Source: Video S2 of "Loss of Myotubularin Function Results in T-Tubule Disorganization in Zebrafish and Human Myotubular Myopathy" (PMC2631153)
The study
Mutations in myotubularin, a lipid phosphatase, cause myotubular myopathy, a severe congenital muscle disease. The authors inject zebrafish embryos at the 1–4 cell stage with antisense morpholinos to lower myotubularin, and examine movement, muscle structure and muscle function.

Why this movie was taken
It belongs to the motor tests. Spontaneous coiling, detected between 17 and 26 hours post fertilization (hpf), is the first recognizable muscle-dependent movement in zebrafish. Embryos injected with myotubularin morpholino were taken out of their chorions by hand at 24 hpf and recorded about 5 min later with a camera on a Leica stereomicroscope. Video S1 is the matching control-morpholino recording. Single greyscale view without fluorescent markers; three embryos are in the field. The Methods give 15 s per coiling recording; the file has 75 frames, but the frame interval and playback speed are not stated. No clock, labels or scale bar. The translation-blocking (ATG) morpholino was the one used for quantitation; the caption does not say which was used here.

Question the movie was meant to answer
Do 24 hpf embryos injected with myotubularin morpholino coil spontaneously, and how often during the recording?

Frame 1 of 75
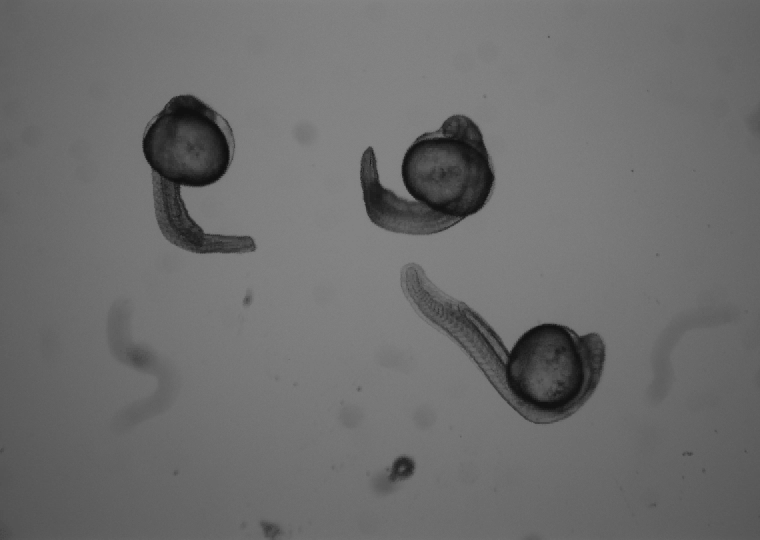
Each embryo carries a simple motor system: a young spinal cord, motor axons and segmented muscle on both sides of the notochord. In zebrafish generally, spontaneous coiling starts in the spinal cord without the brain. Pacemaker-like interneurons and motor neurons, coupled by gap junctions, depolarize together in periodic bursts; acetylcholine then excites the muscle on one side, calcium release shortens it, and the tail swings toward that side before relaxing. Coiling peaks early and has normally slowed by 24 hpf, so pauses of several seconds are expected.

Myotubularin removes the 3-phosphate from PI3P and PI(3,5)P2, lipids that control membrane traffic. Its loss is thought to disturb the tubules and sarcoplasmic reticulum that link excitation to calcium release. The test is whether embryos with lowered myotubularin still produce coils, and how often.

All three have formed a head, yolk and extended tail. The lowest embryo lies on its side, its trunk fairly straight, with repeated muscle segments visible toward the tail, so gross segmentation has occurred. The two upper embryos hold bent tails, one turned sharply and one curving back beside the yolk. One frame cannot tell active contraction from resting curvature retained after life in the chorion; only movement and recoil will.

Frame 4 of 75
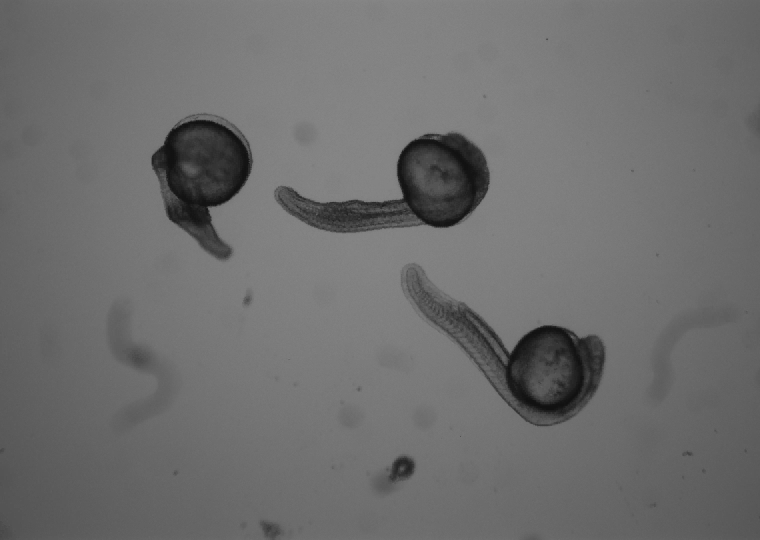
Two of the three embryos are moving under their own power, so lowering myotubularin has not silenced the path from spinal cord to muscle in them. The embryo nearest the centre is finishing a coil: its sharply bent tail opens in large steps, then slows and settles nearly straight with a slight curve at the tip. Its bend in the first frame was therefore largely active contraction. The muscle on the bent side is probably relaxing as calcium is pumped back into the sarcoplasmic reticulum, while the stiff notochord springs the trunk straight.

The left embryo's sharply turned tail also opens over the first two steps, so it too was probably ending a coil that began before recording. Then within one frame its trunk contorts and looks foreshortened, and its head and yolk roll around. This abruptness suggests a new contraction, with the heavy yolk turned by the reaction; a current is unlikely, since nearby debris stays put.

The lowest embryo remains still, which could simply be a pause between bursts.

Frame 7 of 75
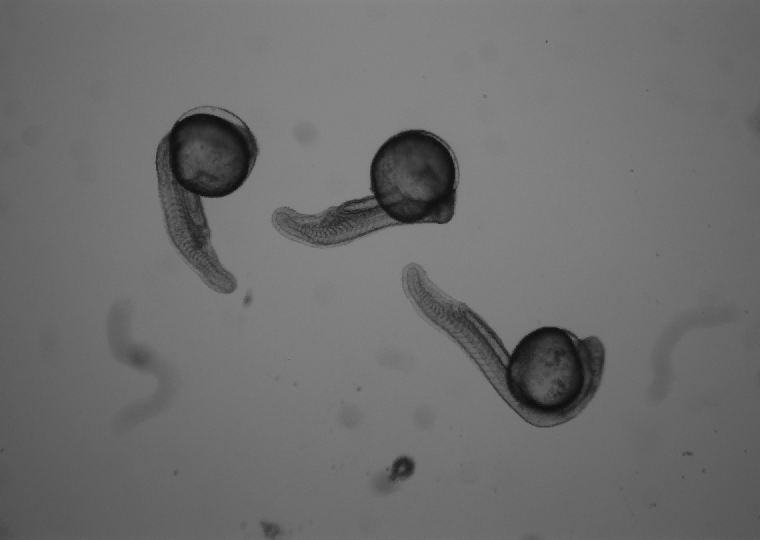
The left embryo completes a contraction-relaxation cycle, so its muscle can both shorten and let go despite the myotubularin knockdown. Its trunk stays contorted for one more frame, then opens in a large step and a smaller one until the tail is extended with its muscle segments in side view. This supports the earlier reading of a new coil. Fast recovery followed by slowing fits falling calcium and crossbridge release, with the notochord and stretched opposite side probably providing the recoil.

The centre embryo rests almost still for two frames, then abruptly rolls in one: its head swings around the yolk, its body shortens in view and its trunk turns side-on. A new burst from the spinal cord is the likeliest cause, with the side-to-side bend now partly hidden along the line of sight. A passive topple of the heavy yolk remains possible; a following recoil would favour contraction.

The lowest embryo still has not moved.

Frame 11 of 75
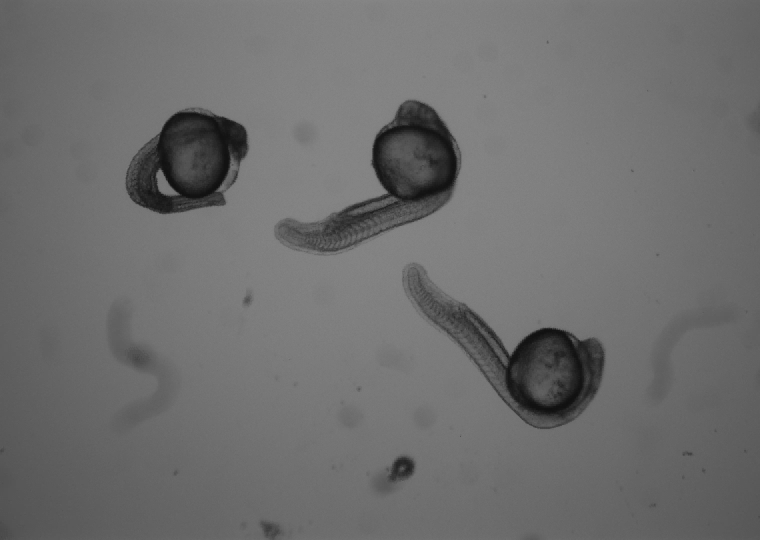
The centre embryo completes a full coil, so the roll seen earlier was probably the start of this contraction, not a topple. Its tail folds hard against the yolk within one frame, reopens over the next two, then rests nearly straight. The folded part darkens because it bends along the line of sight. Muscle on one side must be receiving a strong, coordinated drive and then releasing it.

The left embryo, after one still frame, starts another coil: its head and trunk roll while its tail stays extended, then the tail is thrown around the yolk and only begins to loosen. The anterior trunk may therefore engage first, though the roll makes the order uncertain.

Both active embryos have now coiled at least twice, counting the bends they were releasing when recording began, so in these two the knockdown spares repeated firing and quick recovery. In other work, double coils appear around 24 hpf as glutamatergic input joins the electrically coupled circuit (PMC4179717, PMC8492062); that could apply here, but the sides are unreadable. The lowest embryo remains still.

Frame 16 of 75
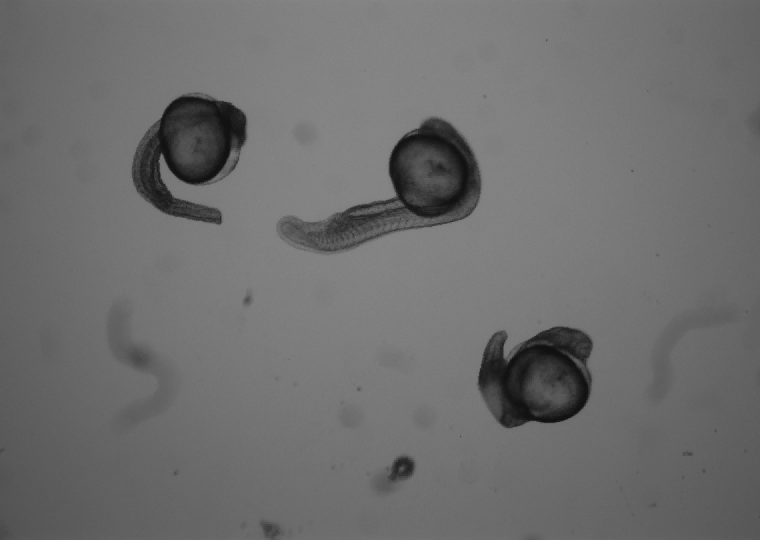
All three embryos have now moved actively, which settles the doubt about the lowest one: its long stillness was a pause, not paralysis. Within a single frame its extended tail folds up beside the yolk and its head swings round, as expected if a spinal burst reaches muscle that can still shorten strongly. Its recovery is not yet visible.

The left embryo's muscle relaxes in diminishing steps, the trunk opening and pausing, then contracts again in one frame and begins to loosen. This bend is shallower than the last but in the same direction, with the body similarly oriented, so the same side probably fired twice. Paired coils typically alternate sides, so this weakens my earlier suggestion of a double coil here. A smaller burst, or fewer muscle fibres recruited, could explain the weaker bend.

The centre embryo's head and yolk turn only slowly while its tail stays put, more like passive settling than another coil.

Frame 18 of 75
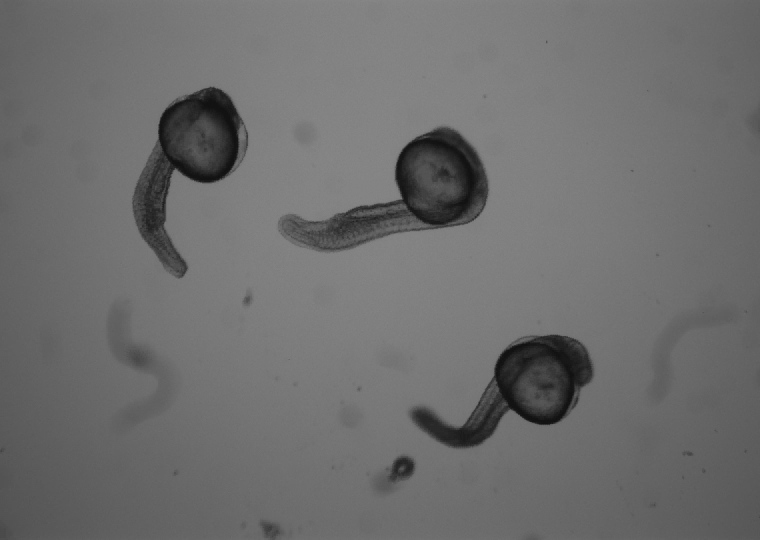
The lowest embryo now relaxes from its coil, so its muscle, like that of the other two, can let go as well as shorten. Its tail loosens only a little in the first frame, then swings out widely in the next. The trunk next to the yolk is already nearly straight while the tail still bends midway along. The anterior segments may have released first, since in zebrafish generally motor drive spreads from head to tail; water drag on the trailing tail would give the same shape. Its tip is blurred, so it is probably still moving or out of the focal plane, and recovery is unfinished.

The left embryo finishes its shallower coil with one large opening step and then a much smaller one, the same slowing recovery as before, so repeated firing has not visibly slowed its relaxation.

The centre embryo's head and yolk keep drifting slowly with no new bend, which supports passive settling between bursts.

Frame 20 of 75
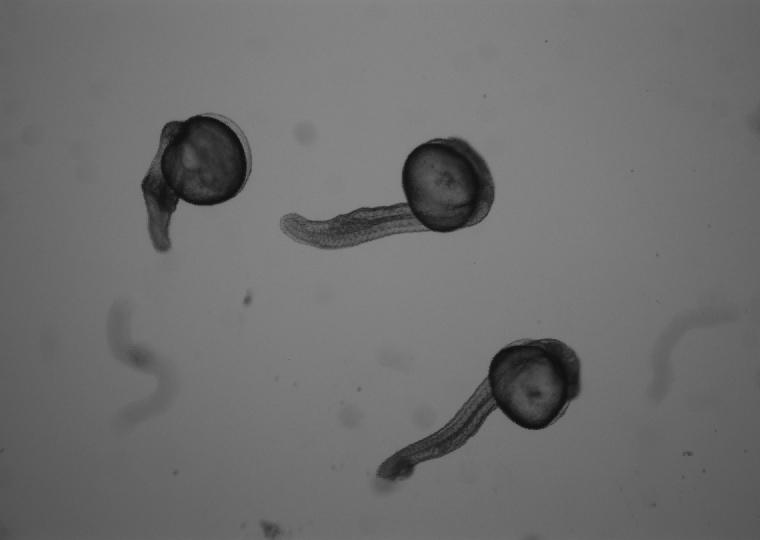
The left embryo's spinal cord has probably fired another burst. Its muscle rests for one frame, then in the next the head swings round the yolk and the trunk turns, shortens in view and kinks beside the yolk while the tail still hangs extended. Its earlier coil also began with a roll of head and trunk before the tail was thrown, so this repeat modestly supports the anterior segments engaging first. The bend is partly along the line of sight, so its side is unreadable, and a following tail swing or recoil would confirm contraction. If confirmed, the short rest means the circuit and muscle were ready again soon after relaxing.

The lowest embryo nearly completes its recovery: its tail opens in a large step, the remaining mid-tail bend disappearing, then a smaller one leaves it almost straight. All three embryos have now shown contraction and relaxation.

The centre embryo's head and yolk still drift slowly with no new bend, consistent with a pause between bursts.

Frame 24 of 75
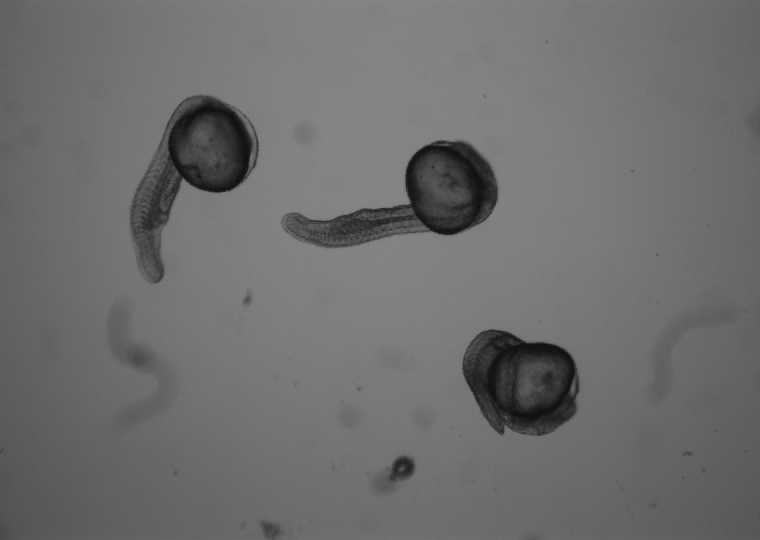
The left embryo's muscle now lets go, confirming that its last roll and kink was a real contraction, at least its fourth. The trunk folds slightly further for one frame, springs open in the next with its muscle segments in side view, then barely changes while head and yolk settle. Repeated firing still leaves recovery quick, so calcium reuptake seems adequate for this work.

The lowest embryo rests for about two frames, then its spinal cord probably fires again: within one frame its head swings round and its tail folds beside the yolk, then draws closer by the next, with no release yet. This coil is nearly the mirror image of its first: the tail now sweeps across to the opposite side of the resting body axis. The opposite flank may have fired, as in the double coils of other work (PMC8492062), although the body also rolls, so the flank is not certain.

The centre embryo stays quiescent. If the file spans 15 s, the left embryo coils about once a second, faster than the pauses of several seconds I expected.

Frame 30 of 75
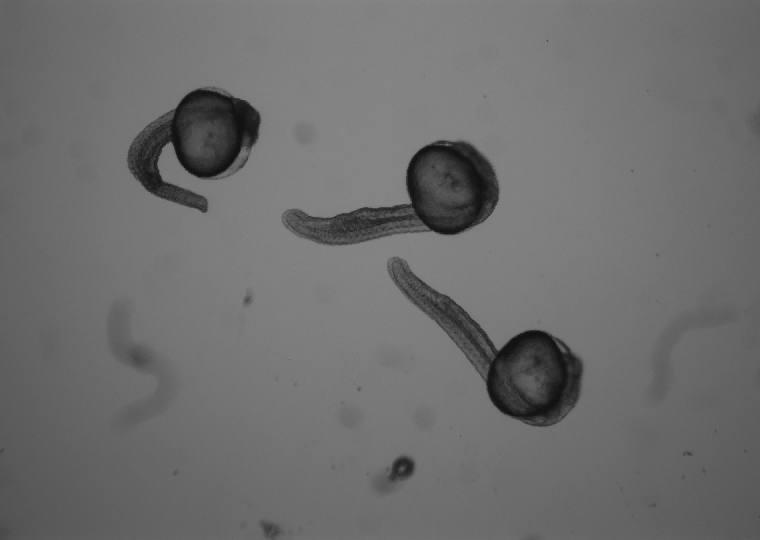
The lowest embryo's muscle now releases, confirming its second coil: its folded tail swings out in one frame, opens further in the next with the tail still curved, is nearly straight by the third, then barely changes. The trunk beside the yolk again straightens first, while the remaining bend shifts tailward.

The left embryo's spinal cord rests for about two more frames, then drives at least its fifth coil. The trunk first wraps the yolk with the tail trailing fairly straight; the tail then draws in and bends sharply midway, while the anterior trunk begins to lift from the yolk. By now the coil is half open, with the sharp bend still in the tail. Anterior segments probably contract and relax before posterior ones, as a head-to-tail motor wave would predict. Drag alone explains less well a tail still folding as the trunk opens, though body roll could exaggerate this.

The centre embryo stays quiet, so each embryo appears to follow its own rhythm, and a short count would miss much of that variation.

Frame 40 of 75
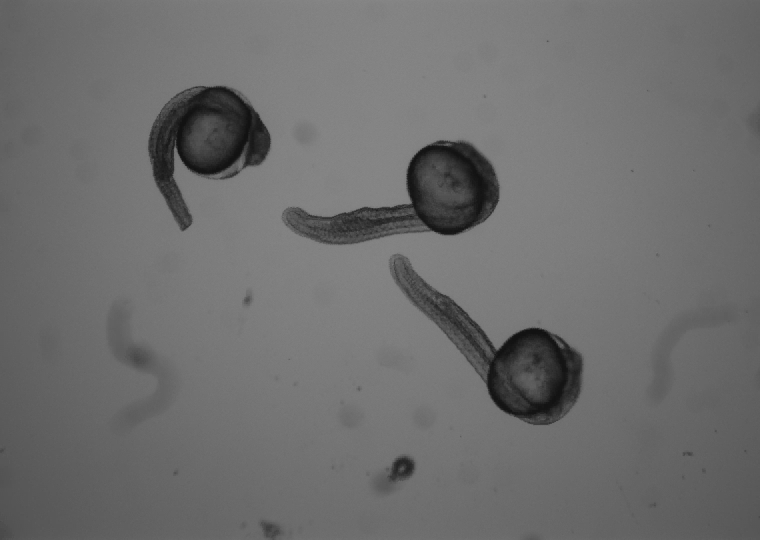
The left embryo's spinal cord keeps firing while the other two circuits stay quiet. Its muscle finishes releasing the fifth coil: the mid-tail bend fades last, and the body rolls back to show its segments side-on. A sixth coil then kinks and foreshortens the trunk, and within two frames the body is extended again. After a brief rest the head swings round and the trunk wraps the yolk while the tail trails fairly straight, so a seventh coil is under way. That shape matches the start of the fifth and again fits anterior muscle engaging first.

The last four coils look alternately kinked and wrapped. In a side-lying embryo, bends toward opposite flanks could look this different, so the sides may be alternating, but body roll or catching different phases could do the same.

Release remains quick through the sixth coil, giving no visible sign of fatigue; the seventh has only begun. The centre and lowest embryos show no new coil, so a long pause in one embryo need not mean weak muscle.

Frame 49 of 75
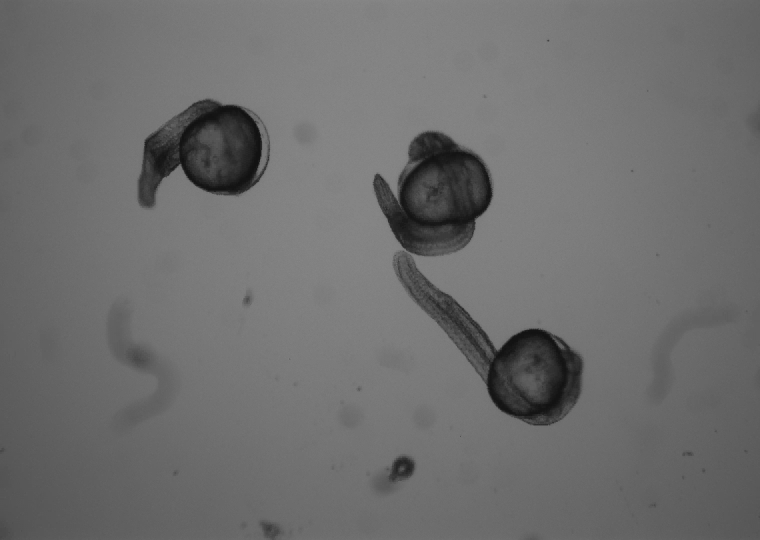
The centre embryo's motor circuit stirs before it fires fully. One frame after the left embryo's seventh coil begins, the centre embryo's head and yolk jerk about half a yolk radius toward its tail and its trunk rolls side-on while the tail stays extended; it settles back over the next few frames. Debris and the lowest embryo stay put, so a current is unlikely. It looks like the roll that opened its previous coil, so a weak burst confined to anterior muscle is probable, though a fuller bend could fall between frames. Seven frames later its head swings round and trunk and tail curl hard against the yolk, its third coil. If the file spans 15 s, it had been quiet for about 6 s before the weak movement. Release is not yet visible.

The left embryo completes its seventh coil, the anterior trunk lifting away while the tail is still bent, again fitting a head-to-tail motor wave. An eighth then kinks the trunk. Kinked and wrapped forms have now alternated over five coils, so sides may alternate, though the flanks remain unreadable.

Both centre movements start with, or one frame after, a left-embryo coil. Chance is still plausible, since several earlier left coils had no partner. The lowest embryo stays quiet.

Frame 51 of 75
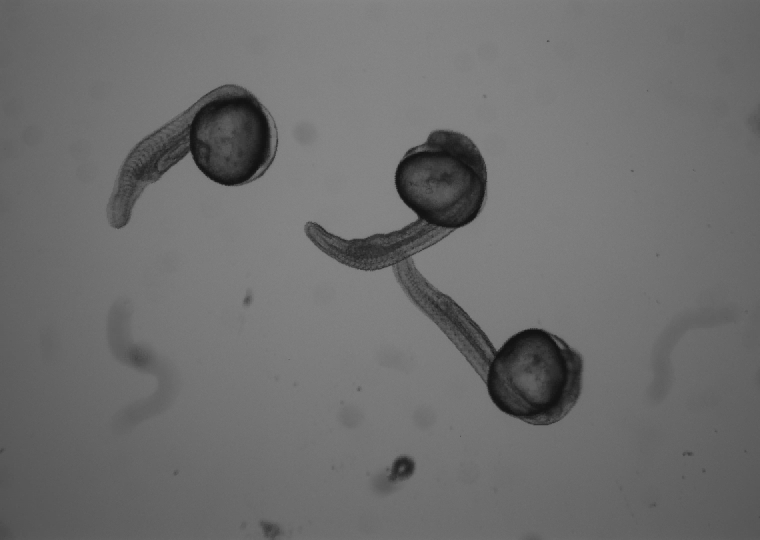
The centre embryo's muscle now releases its third coil, and quickly, so a long spell with only one weak movement has left both shortening and relaxation intact. The trunk lifts off the yolk first while a sharp bend persists midway along the tail; one frame later that bend has opened into a shallow curve. All three embryos have now straightened in this order, which fits motor drive ending earlier in anterior segments, although drag on the trailing tail would delay it too.

The left embryo's eighth coil is confirmed as a contraction: its kinked trunk springs open in one frame, then extends only slightly further, with no visible slowing after so many bursts.

The centre embryo's tail sweeps across the lowest embryo's tail tip, yet the lowest embryo neither shifts nor coils. Touch can evoke coils at about this age in other work, but the tails may lie at different depths, so this is not evidence of lost touch sensitivity.

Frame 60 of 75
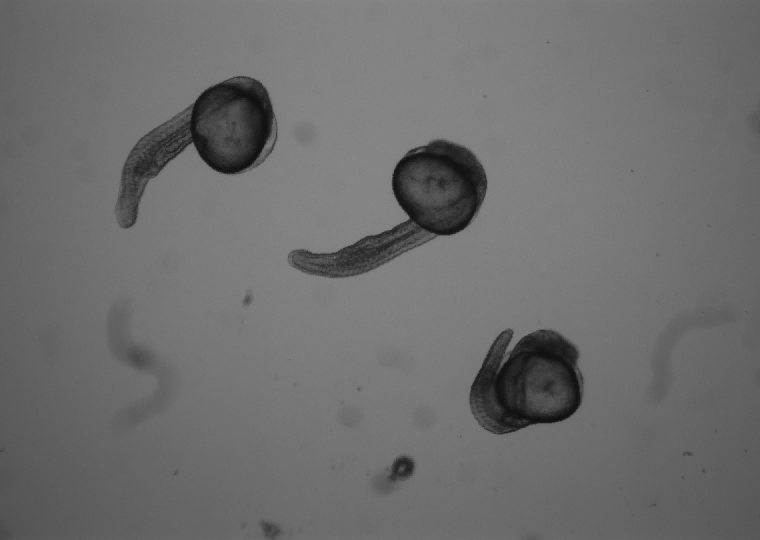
The lowest embryo's spinal cord breaks a long silence and drives its third coil. After several nearly still frames and a slight shift of head and yolk, in a single frame the head swings round and the trunk bends hard against the yolk, the tail drawn up beside it as in its first coil, the opposite way to its second. It still shortens its muscle strongly after resting 6–7 s, if the file spans 15 s. Release is not yet visible. The centre embryo's tail had lain across its tail tip for about seven frames and slid clear only a few frames before this coil. A response would normally follow first contact sooner, so a spontaneous burst is likelier, but a touch during that slide cannot be excluded.

The left embryo now takes its longest rest so far, its head and yolk only settling slowly. Its circuit may simply be pausing between clusters of bursts. Fatigue is possible, but its last release was quick and the trunk stays relaxed.

The centre embryo loses most of its remaining tail curve over the first few frames, then its body keeps drifting slowly without a new bend. This looks like passive recoil and settling after the muscle has relaxed.

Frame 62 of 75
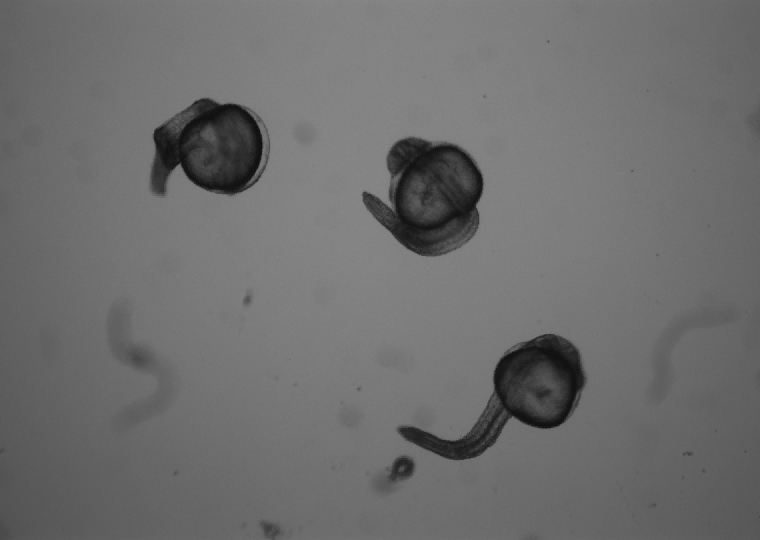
The left embryo's spinal cord fires again, ending its longest rest and making fatigue an unlikely explanation for that pause. In one frame its head and yolk swing round and the trunk kinks sharply, its ninth coil. The bend is still held a frame later, so release has yet to begin. This coil is kinked like the eighth, breaking the kinked-wrapped sequence; strict alternation of sides now looks less likely, although the circuit may simply restart on either side after a long rest.

The lowest embryo's muscle releases its third coil: the tail first loosens from the yolk, then swings out with the anterior trunk nearly straight and the bend now farther back, the same order as before.

The centre embryo stays relaxed for one frame, then its head swings and its trunk and tail wrap the yolk, a fourth coil. All three are now active, but they started in successive frames and nearby debris stays put, so chance overlap seems likelier than a shared disturbance.

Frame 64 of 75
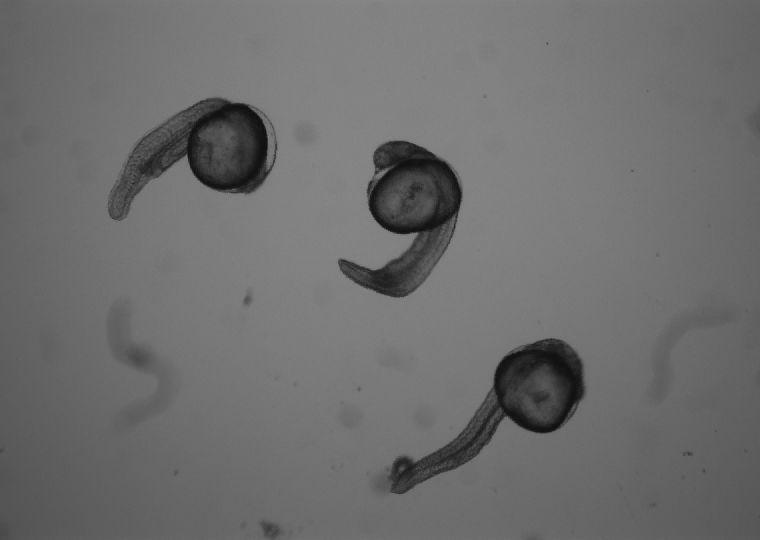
The muscle of all three embryos is now letting go after nearly simultaneous coils, so knockdown still permits complete contraction-relaxation cycles late in the recording. The centre embryo shows most of one cycle: its trunk was wrapping the yolk with the tail trailing, the tail then folds tightly, partly along the line of sight, and a frame later the trunk swings away while a bend remains midway along the tail. Folding last and opening last again fits motor drive passing from head to tail, though drag and body roll contribute. If the file spans 15 s, this took about 0.4 s.

The left embryo's ninth coil is confirmed: its trunk springs open in one frame, segments side-on, then extends only slightly, so the brief hold was not a failure to relax. The lowest embryo's remaining tail bend opens in one large step and a smaller one, completing its third coil. Calcium reuptake therefore looks adequate, though modest slowing could escape this frame rate.

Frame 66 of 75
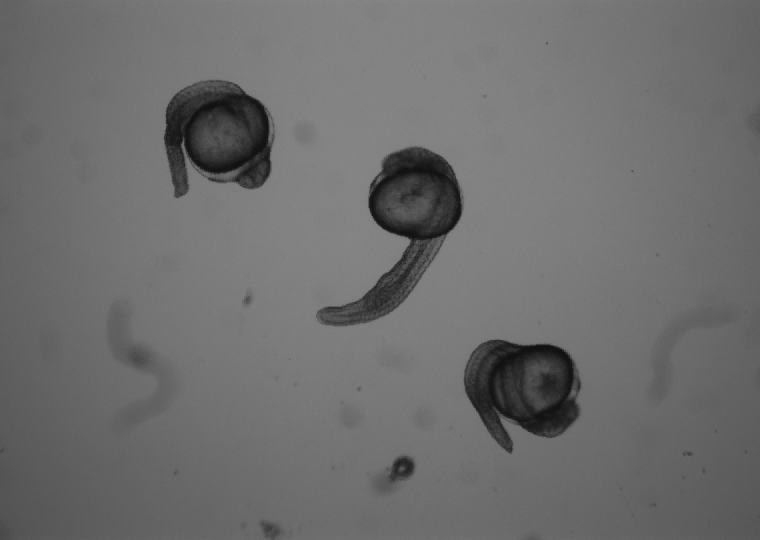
The lowest embryo's spinal cord fires again soon after its last burst, driving a fourth coil. Its muscle is nearly at rest for one frame, then in the next the head swings round and the trunk wraps the yolk, with the tail trailing fairly straight. Its first two coils also came close together before a long silence, so its circuit seems to fire in pairs. In both pairs the second coil sweeps the tail to the opposite side of the body axis from the first. That fits the double coils reported around 24 hpf, one to each side, as glutamatergic drive joins the electrically coupled network (PMC8492062, PMC4179717), though the body also rolls, so the flanks are not proven.

The left embryo starts its tenth coil in the same frame, in the wrapped form after a kinked ninth. The kinked-wrapped sequence has thus resumed, modestly reviving side alternation within a cluster of bursts. Both embryos are bent with tails trailing, again fitting anterior muscle engaging first; neither has released yet.

The centre embryo's muscle finishes relaxing, its mid-tail bend opening to a shallow curve. Close overlaps between embryos make a shared trigger worth considering, but debris stays put and chance remains plausible.

